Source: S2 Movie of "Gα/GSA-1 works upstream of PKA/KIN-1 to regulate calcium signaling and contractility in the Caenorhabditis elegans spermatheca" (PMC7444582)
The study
The authors film ovulation in living Caenorhabditis elegans hermaphrodites and test what G-protein and protein kinase A signalling do in the spermatheca, a contractile tube that receives the oocyte. It has a distal neck, a central bag and a spermatheca-uterine (sp-ut) valve.

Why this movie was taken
It is the example of one ovulation in an otherwise wild-type animal fed gsa-1 RNAi, which depletes the Gαs protein GSA-1. The spermatheca expresses the calcium sensor GCaMP3 (fln-1 promoter), brighter when calcium rises. Single panel, wide-field fluorescence, 60x objective, young adult immobilised with beads, acquired at 1 frame per second. Intensity is shown in false colour, dark blue low to yellow-white high. Printed clock 0 to 1206 s; many frames are repeats. Scale bar 10 µm. Oocyte entry begins at about 30 s. Orientation is unsure: the methods place the sp-ut valve on the right, but the caption says the oocyte enters from the right. Black wedges at the left edge are probably from image rotation or registration.

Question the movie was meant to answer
With GSA-1 depleted, where and when does the calcium signal change during an ovulation, and what happens to the oocyte or embryo?

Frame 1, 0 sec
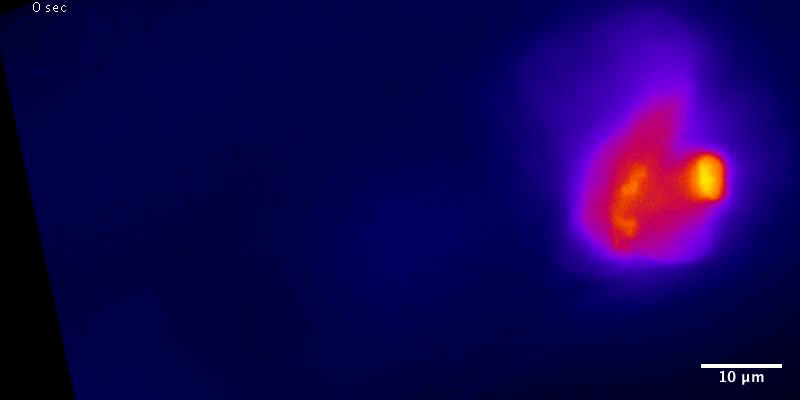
The spermatheca is a tube of 24 myoepithelial-like cells that stores sperm and is the site of fertilisation. Its distal neck admits the oocyte, its bag holds it, and the sp-ut valve, a small syncytium, gates exit to the uterus. In earlier work on wild type, entry stretches the cells and triggers calcium release through PLC-1 and IP3 receptors. Calcium pulses then travel across the bag, actomyosin contracts, and the valve opens to expel the embryo. Gαs (GSA-1) normally stimulates adenylyl cyclase, raising cAMP and activating PKA. Depleting it tests whether that pathway shapes when and where calcium rises, and whether bag contraction and valve opening stay coordinated.

The spermatheca is still empty, about 30 s before entry: its cells form a compact, folded mass roughly 20 µm across, with no dark oocyte inside. GCaMP3 is moderate in the bag, somewhat stronger along an inner fold, and strongest in a small, sharply bounded body at one end. That body is a candidate for the sp-ut valve, but a fold of proximal bag could look the same. Its end is probably the proximal one: the methods place the valve there, and in the study's wild-type movie, laid out the same way, the oocyte enters from the opposite side, despite the caption. Folded, overlapping cells and uneven sensor expression also brighten wide-field signal, so a single frame cannot show that calcium is elevated; this is the baseline for comparison.

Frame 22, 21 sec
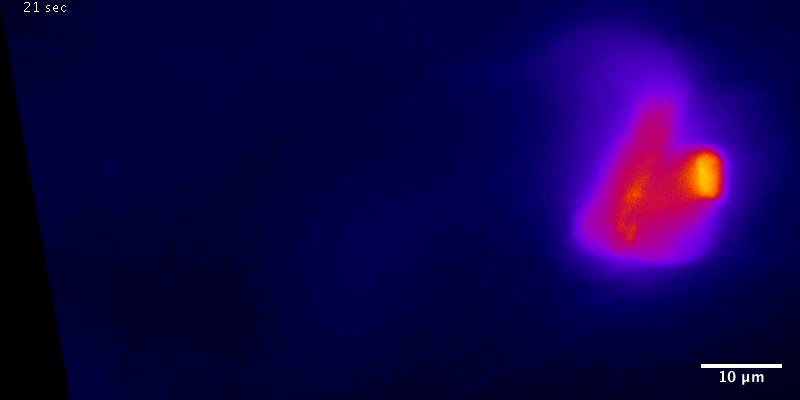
The empty spermatheca is starting to be pulled open for its oocyte, although its cells launch no travelling calcium wave. GCaMP3 falls gently in the bag and along the inner fold, while the bright terminal body stays the strongest region. The decline is gradual, so it may reflect calcium settling towards rest, but bleaching or a small focus change could do the same. One brief exception comes at 6 s, when the tissue between fold and bright body, and a small patch on the flank facing away from the oocyte, brighten and return to baseline by 9 s. This may be a short local calcium pulse in proximal or valve cells, or tissue moving briefly into focus.

Between about 15 and 18 s a faint, out-of-focus part of the distal tissue is drawn out to a point away from the bright body. By 21 s that point has thinned into a strand reaching a few micrometres farther, and the adjoining bag margin has flattened and narrowed. In wild type, the most proximal sheath cells pull the spermathecal neck over the entering oocyte [PMC6473838], so this is probably the start of that pull; a general body movement is also possible. The deformation comes without a clear calcium rise, which argues against a calcium-driven bag contraction.

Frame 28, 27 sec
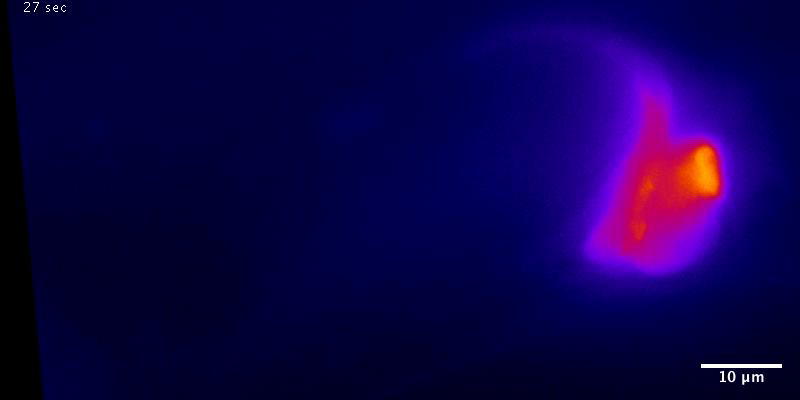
The distal spermatheca is probably being drawn over the incoming oocyte. The strand drawn out by 21 s has become a faint, thin sheet of GCaMP3-expressing tissue arcing away from the upper bag, and by 27 s it reaches roughly 20 µm around one side of a dark, unlabelled space. A very faint spot runs ahead of the sheet, probably on the neck or the sheath, and moves about 7 to 8 µm farther from the bag between 24 and 27 s, so the pull is fast. The adjoining tissue narrows to a strip and the bag's opposite corner sharpens, as expected if the neck's cells are being stretched around the oocyte's leading face. The oocyte itself is unlabelled, so its outline is only inferred.

The arc opens away from the compact, bright tissue. This supports reading that tissue as the proximal end, next to the sp-ut valve, with entry from the opposite side, contrary to the caption.

This stretch has not yet evoked a calcium rise: the bag and fold show no wave, and the valve candidate dims slightly. The faintness of the arc probably reflects thin or out-of-focus tissue, not necessarily low calcium.

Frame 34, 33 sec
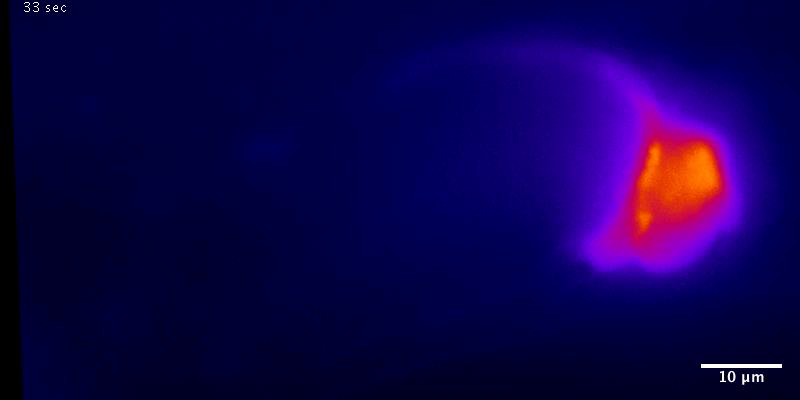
Entry is under way: the distal spermatheca is being drawn further over the oocyte. The thin GCaMP3-expressing sheet now curves roughly 10 µm farther along the unlabelled space than at 27 s. The strip of upper bag that fed into it has thinned and faded, so folded tissue is probably being unfolded and stretched around the oocyte. This steady advance fits continued pulling by the gonadal sheath.

The cells between the inner fold and the valve candidate, and the fold itself, brighten progressively over these 6 s, while the lower bag changes little. This may be the first local calcium response to entry, but the same tissue is also being squeezed into a compact wedge, and thicker, overlapping cells would brighten too. A small patch on the flank facing away from the oocyte also lights up at 33 s, close to where one did at 6 s, so this may be a second brief local pulse and not a response to entry.

The valve candidate's peak drops slightly as its neighbours brighten, blurring its edge. In wild type, valve calcium rises as the oocyte enters [PMC7340503]; no strong transient is evident here yet. The stretched sheet carries no visible wave.

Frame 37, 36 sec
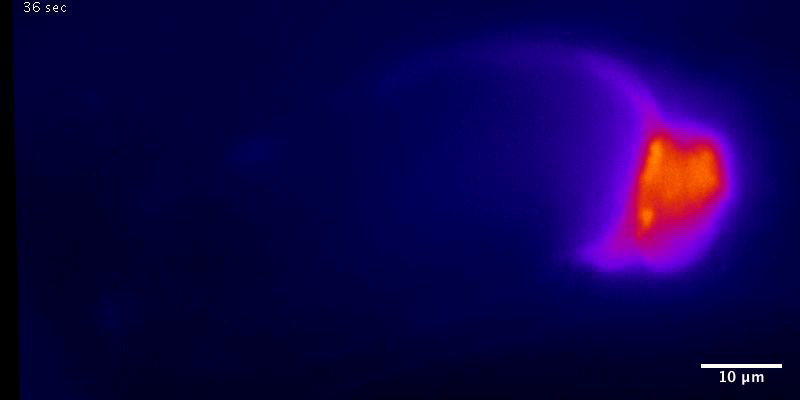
The oocyte is still entering. The stretched distal sheet extends only slightly farther along the unlabelled space, so most of its advance came before 33 s. The remaining folded bag is being reshaped instead: its margin beside the valve candidate smooths and draws in, and a shallow notch forms between the inner fold and that body. Pressure from the arriving oocyte, with pull from the sheet, probably reshapes it, although weak local contraction is possible.

GCaMP3 is evening out rather than rising everywhere. The valve candidate dims further, while the upper fold and the cells between them hold or brighten slightly, so the candidate no longer stands out. The patch that lit up on the flank facing away from the oocyte at 33 s has gone, so it was brief. The remaining pattern could be modest calcium signalling in bag cells as calcium falls in the bright body, but tissue crowding and focus could give the same. No wave crosses the bag, and the valve transient common in wild-type entry is still not evident.

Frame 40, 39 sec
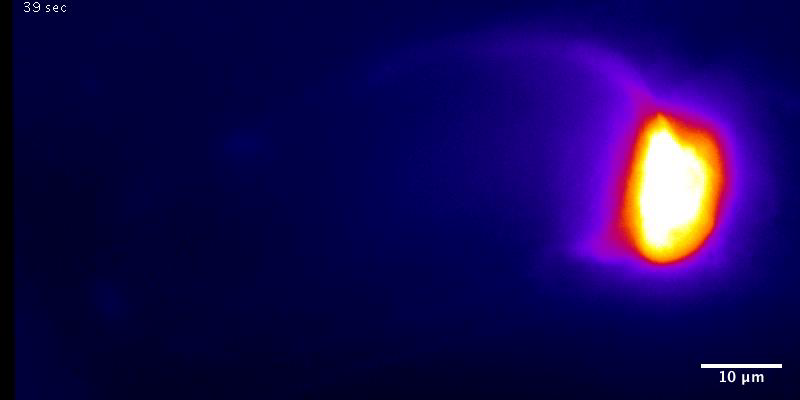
The compact proximal tissue ahead of the oocyte fires the first unmistakable calcium transient of this ovulation. Within 3 s, GCaMP3 jumps to the top of the display range along the inner fold and through the centre of the mass, and the previously dim lower bag rises strongly too. Crowding or focus could hardly produce so large and fast a rise. By analogy with wild type, entry stretch probably triggers PLC-1 and IP3-receptor calcium release. With GSA-1 depleted, the tissue can therefore still respond to entry.

The response is regional: the sheet stretched over the oocyte stays faint and barely advances, and no wave travels along it. The mass rounds slightly and its lower margin draws in, perhaps early contraction.

Place and timing match the study's wild-type movie, where the compact tissue at the same end, which the authors call the sp-ut valve, fires some 10 to 15 s after the bag starts to stretch, much as here. The valve therefore probably lies within the brightest region, alongside proximal bag cells. The corner body brightens less than the fold and centre, so it is probably not the main valve signal.

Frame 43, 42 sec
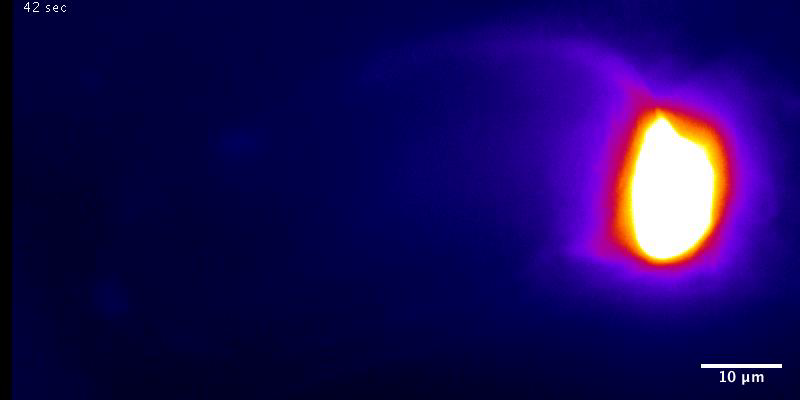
The calcium transient in the compact proximal tissue is still building and now involves nearly all of it. At 39 s the fold and centre led; by 42 s the lower bag and the flank facing away from the oocyte have also reached the display ceiling, leaving only a thin rim and the corner body below it. This order could mean calcium release spreading between neighbouring cells, or all the cells rising together with the thicker, brighter ones saturating first. Saturation now hides the peak and any internal wave.

The corner body brightens further, so it shares in the response or lies within the glow of its neighbours, but it stays below the ceiling, which again argues that the main valve signal lies elsewhere in the mass.

The sheet over the oocyte stays faint and hardly advances; the wider glow beside the mass is probably out-of-focus light, so it does not show calcium spreading into the sheet. The mass keeps nearly the same outline, so strong calcium has not yet produced a clear contraction, plausibly because force lags calcium or the oocyte resists it.

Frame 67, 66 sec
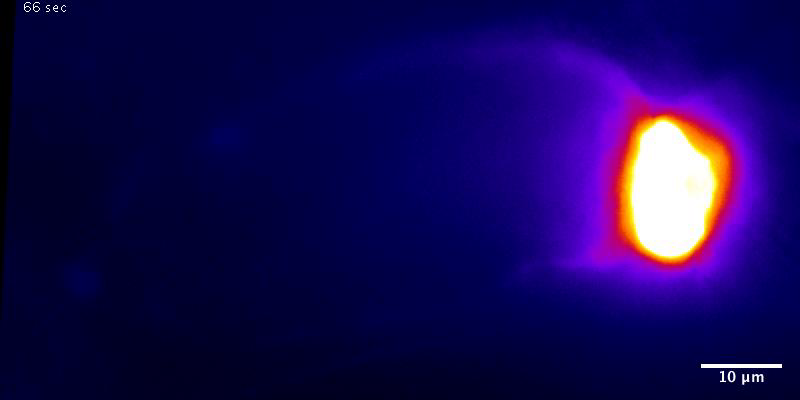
The compact proximal tissue holds its calcium high instead of relaxing: GCaMP3 stays at the display ceiling through most of the mass for the whole 24 s, so entry has evoked a sustained response rather than a brief spike. In the study's wild-type movie the matching transient has lost most of its height by 27 s after its onset, the stage reached here, so relaxation already looks delayed, although these are single animals. Saturation could hide pulses within the plateau. A small patch near the flank facing away from the oocyte slips just below the ceiling by 63 s and persists at 66 s, possibly the first local decline. The corner body never saturates, and the saturated area beside it shrinks slightly.

The oocyte meanwhile probably continues to settle into the distal spermatheca. A second faint strand lengthens by several micrometres from the lower corner of the mass, so stretched cells now seem to border the oocyte on both sides. Two faint spots stand about 25 µm apart at the far end and may mark the neck or the sheath there. No wave travels along either strand.

Despite high calcium, the mass barely changes shape. If it includes the valve, it may be holding tone against the oocyte, but force is not visible here.

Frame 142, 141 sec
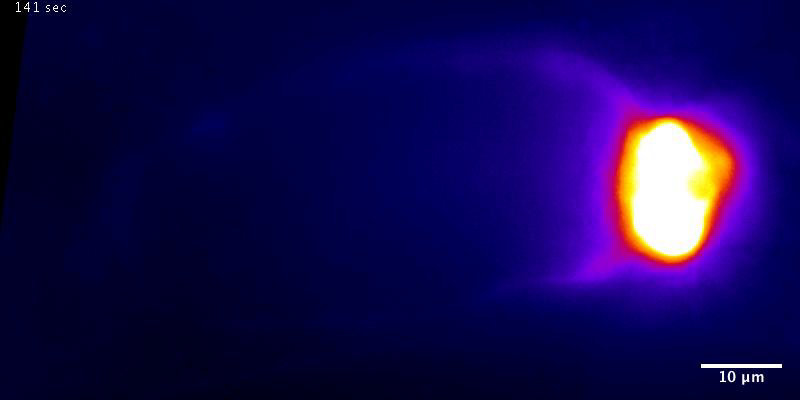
The compact proximal tissue is still holding the calcium plateau it reached at entry, now for about 100 s, with only slow, local relaxation. GCaMP3 stays at the display ceiling through the core, but the small patch near the flank facing away from the oocyte dims clearly by 78 s and persists, opening onto the margin by about 105 s. This supports the earlier suggestion of a local decline. The saturated core also narrows on the oocyte-facing side, while the corner body roughly holds its signal; slight thinning or focus drift could contribute.

The plateau is not perfectly smooth. At 84, 105 and 129 s the unsaturated rim, most clearly the flank facing away from the oocyte, brightens by about 7 to 12% for 3 to 6 s. The sheet does not follow, so these are probably small calcium pulses in valve or proximal cells; a rhythmic change of focus there is possible.

The stretched bag is quiet: the sheet over the oocyte stays faint and carries no travelling wave. Its lower strand lengthens a few micrometres, so the cells are probably still settling around the oocyte. Neither the mass nor the sheet visibly constricts and nothing is expelled. In the study's wild-type movie the distal bag starts to brighten within seconds of the first proximal rise and climbs several-fold over the next 80 s, so the silence here is already unlike that animal.

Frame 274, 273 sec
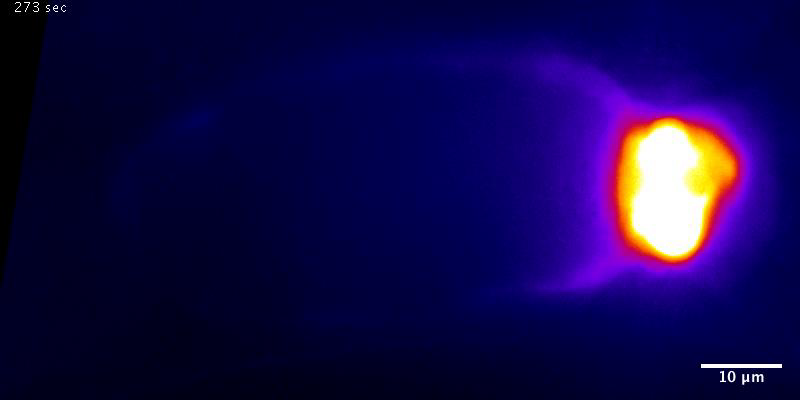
The GSA-1-depleted spermatheca is still holding the oocyte about four minutes after entry began, its proximal tissue locked in high calcium while the stretched bag stays quiet. GCaMP3 remains at the display ceiling through most of the compact mass. The dimmer patch on the flank facing away from the oocyte widens slowly, so the saturated core narrows into two lobes joined by a waist. The corner body brightens by a few percent and bulges a little, so the tissue is deforming gently without a general fall. Brief brightenings of the rim, strongest on the flank facing away from the oocyte, recur every 21 to 27 s between 186 and 261 s, so small rhythmic calcium pulses probably ride on the plateau at this end alone.

The thin sheet and a faint distal patch and arc together trace a space about 60 µm long, which suggests that the bag now encloses the oocyte. No bag wave, constriction or exit is evident. In the study's wild-type movie, both ends of the bag are bright and the embryo is nearing exit at this interval after the first proximal rise. That contrast suggests that GSA-1 is needed to activate bag calcium, though it rests on one animal of each kind.

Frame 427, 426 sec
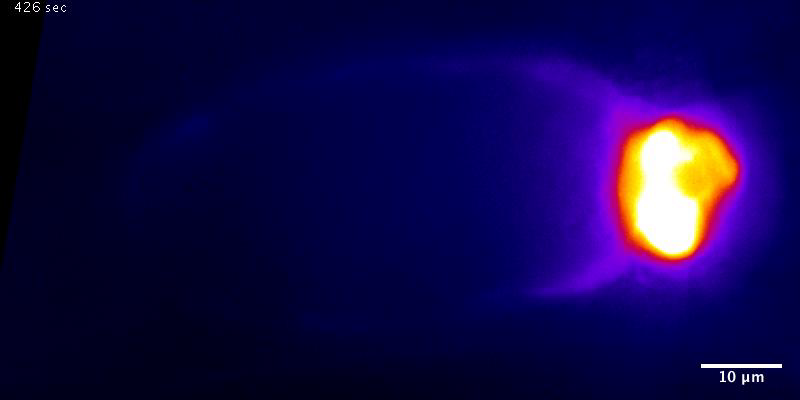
The GSA-1-depleted spermatheca remains stalled about 6.5 minutes after entry began: its proximal tissue keeps calcium high, while the bag around the oocyte neither pulses nor squeezes. The saturated core loses about a quarter of its area. Its waist and upper lobe narrow, and the dimmer patch on the flank facing away from the oocyte resolves into a rounded area about 5 µm across. This patch may be a cell with lower calcium, or a nucleus that excludes the sensor and emerges as surrounding signal falls below the ceiling. Slow calcium decline is plausible, but bleaching would also shrink the core. The brief rim pulses continue at about the same spacing, on the side facing away from the oocyte, and never reach the sheet.

The sheet bordering the oocyte keeps its position, with no travelling wave, and its faint distal end fades slightly. The mass barely changes shape and nothing leaves, so sustained proximal calcium is not accompanied by visible expulsion. A wild-type oocyte usually spends 3 to 5 minutes in the closed spermatheca [PMC7340503], so this one is overdue. The continued silence strengthens the suggestion that GSA-1 promotes bag calcium and contraction, though one animal cannot establish it.

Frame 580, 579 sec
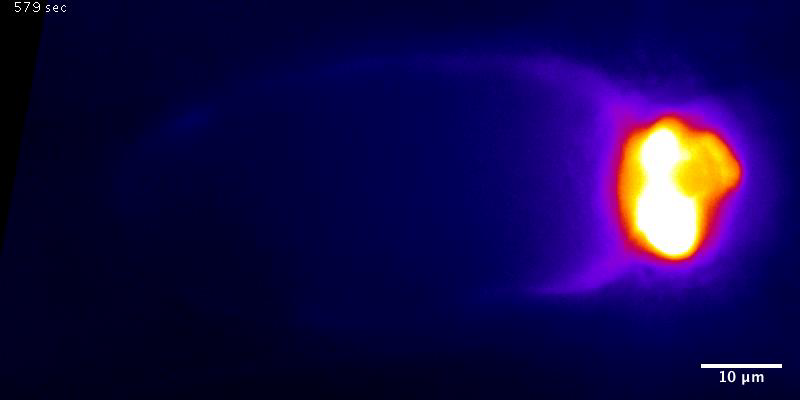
The GSA-1-depleted spermatheca is still stalled, about nine minutes after entry began. The proximal tissue keeps GCaMP3 at the display ceiling through a two-lobed core that shrinks only marginally, and the rounded dimmer area beside it keeps its size and place. So steady a mean level probably means that calcium release or influx is nearly balanced by pumping back into stores and out of the cell.

Small pulses ride on that level. About every 20 to 30 s the rim and corner body brighten and relax within 3 to 6 s, by as much as 15% on the flank facing away from the oocyte. The sheet and the space beyond it change by 3% or less. These are probably repeated brief calcium releases in valve or proximal cells, although a rhythmic focus change confined to that tissue is not excluded; saturation hides whether the core joins in.

The bag cells stretched around the oocyte stay faint and hold their position. They show no travelling wave or squeeze, and the enclosed space neither shortens nor empties. The oocyte, probably an embryo by now if fertilised, therefore appears to be retained. A closed valve, a bag that generates too little force, or both could explain this. The quiet bag fits a need for Gαs–PKA signalling to activate bag calcium, but this movie cannot separate that from a valve defect.

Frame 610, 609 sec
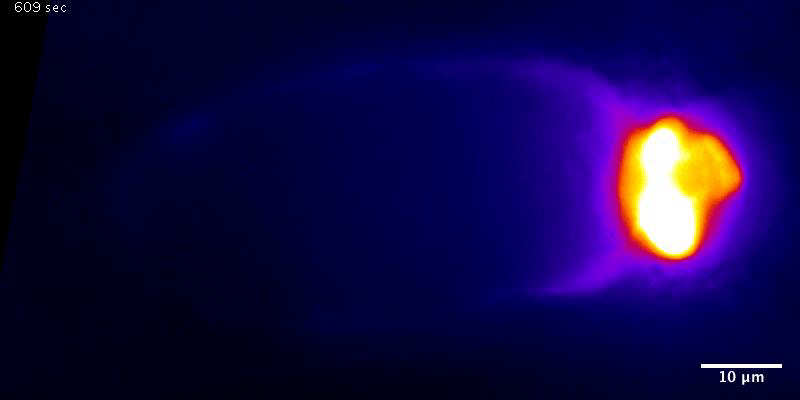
The GSA-1-depleted spermatheca remains stalled ten minutes after entry began. Its proximal tissue keeps calcium on the same plateau, with the two-lobed saturated core and the rounded dimmer area essentially unchanged, and one more of its brief rim pulses comes at 600 s. The stretched bag stays faint, carries no wave and still encloses the unlabelled space, so the oocyte or early embryo appears to be retained.

The tissue also moves slightly in the last few seconds. After holding still until 603 s, the distal patch shifts sideways by about half a micrometre by 606 to 609 s, the adjoining upper sheet dips slightly with it, and the corner body's tip moves a little the same way as its lower edge sharpens. No calcium rise accompanies this shift, so it is probably passive: a small body movement or a tug from neighbouring tissue such as the sheath or uterus. A change in registration could contribute. Nothing shortens the enclosed space, so this is not yet evidence of bag contraction or valve opening.

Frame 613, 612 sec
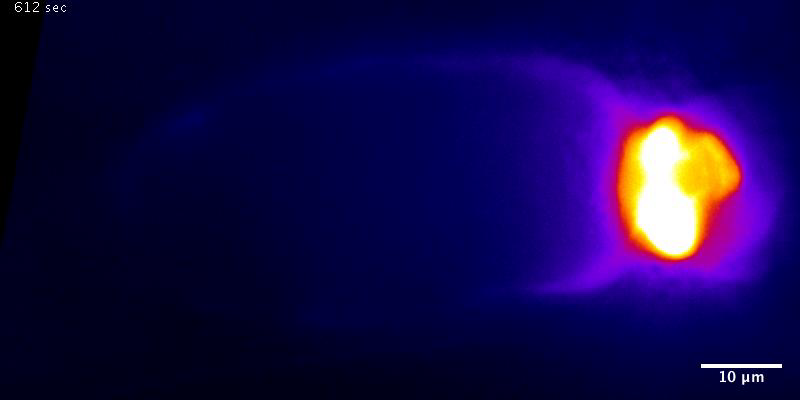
Tissue on the side of the compact mass facing away from the oocyte now gives a new signal, while the rest of the GSA-1-depleted spermatheca stays stalled. Within 3 s, a faint GCaMP3-positive area appears beside the lower core and below the corner body. It reaches about 8 µm outward and fades away from the mass, yet has a recognisable outer edge. It could be a calcium rise in valve or neighbouring uterine cells, or sensor-expressing tissue moving into view. The small movement just before favours the second. Smaller brief patches close to this place at 6 and 33 s, and the repeated pulses of this flank, favour the first, although this event is larger than those pulses and falls only 12 s after the last one.

The saturated core and dimmer area barely change, so no large calcium release visibly drives this, although saturation could hide one. The distal patch and upper sheet have largely moved back, so their earlier shift was transient and passive or due to registration. The bag remains faint and wave-free, and the enclosed space has not shortened. Valve opening is therefore possible but unproven, and the oocyte or embryo still appears to be retained.

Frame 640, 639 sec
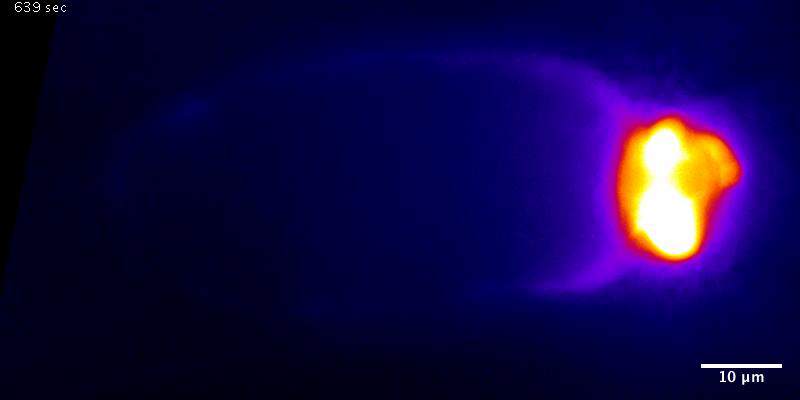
The GSA-1-depleted spermatheca remains stalled, and the GCaMP3 signal that appeared outside the compact mass proves fleeting: most of it is gone by 615 s, all of it by 618 s, and it does not return. A brief calcium rise in valve or uterine cells would fit, as would sensor-expressing tissue moving past; the loss of its outer edge with no lasting change nearby cannot separate them. Either way, the earlier suggestion of possible valve opening is weakened.

The proximal tissue's plateau dips slightly. The core is a little larger from 624 to 633 s, with another brief pulse of the rim at 633 s, then its upper lobe shrinks and its waist narrows by 639 s, while the corner body and the rounded area dim by about 5%. The saturated area is then within a few percent of what it was at 609 s, so much of this drop is the return from the pulse. A modest calcium decline may also be starting, but a small focus change or bleaching could contribute.

The stretched bag stays faint, wave-free and in place around the unlabelled space, so the oocyte or embryo still appears to be retained.

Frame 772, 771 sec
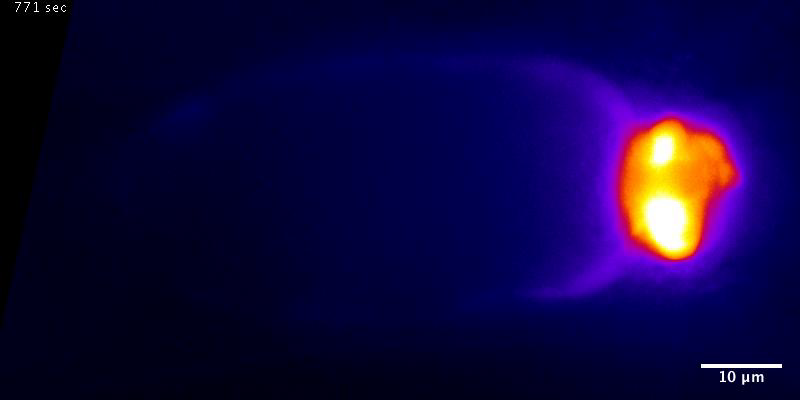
The proximal tissue of the GSA-1-depleted spermatheca slowly comes down from its calcium plateau. The dip at 639 s is not itself the turning point, since the saturated core regains most of its area by 669 s; the sustained fall sets in around 675 s. The waist then gives way by about 690 to 720 s, leaving two separate patches, with the upper shrinking most. The corner body and rounded area dim in parallel, by about a quarter and a fifth of their 579 s signal. The stretched sheet and the space around the oocyte also lose about 10 to 15%, so part of this decline is shared by the whole field and probably reflects bleaching, illumination or focus. The extra loss in the mass suggests a real but smaller calcium fall, with pumping outpacing release. Calcium in the core is still well above its pre-entry level. Brief rim pulses, again about every 20 to 25 s, continue on the flank facing away from the oocyte.

The mass keeps almost the same outline, so falling calcium brings no visible opening. The bag stays faint and wave-free, its proximal shoulder at most slightly rounder, and the enclosed space does not shorten. About 12 minutes after entry, the oocyte or embryo still appears to be retained.

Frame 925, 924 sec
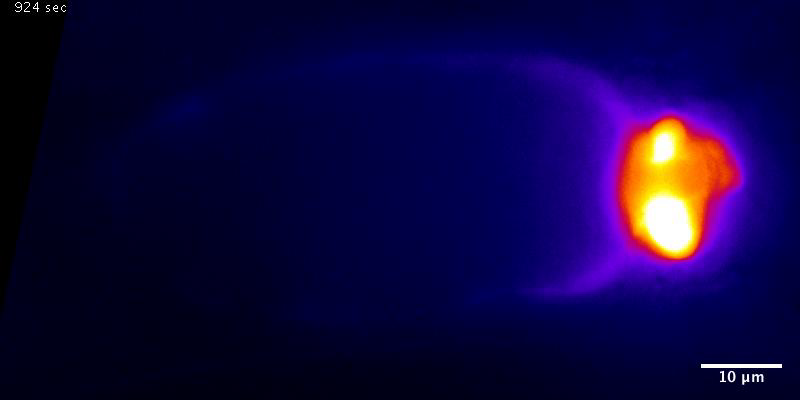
The proximal tissue of the GSA-1-depleted spermatheca stops relaxing as a whole, and its regions now diverge. The lower saturated patch regains a little area by about 795 s and ends the interval broader than at 771 s, while the upper patch and the flank facing the oocyte roughly hold. The corner body keeps fading, by about a tenth. The sustained decline seen at 771 s has therefore stalled in the core. The sheet and surroundings also hold level, so bleaching or focus is unlikely to explain the corner body's loss. The lower cells are probably restoring a balance between calcium release and pumping, or even gaining calcium, while the corner body continues to lose it. Tissue rearrangement could contribute, since the notch between the upper lobe and corner body also deepens slightly. Brief pulses of the rim, up to 20% on the flank facing away from the oocyte, still come about every 24 s.

This activity stays local. The bag cells remain faint, wave-free and in place, and the enclosed space does not shorten. About 15 minutes after entry began, the oocyte or embryo still appears to be retained, with calcium high at the proximal end but no visible expulsion.

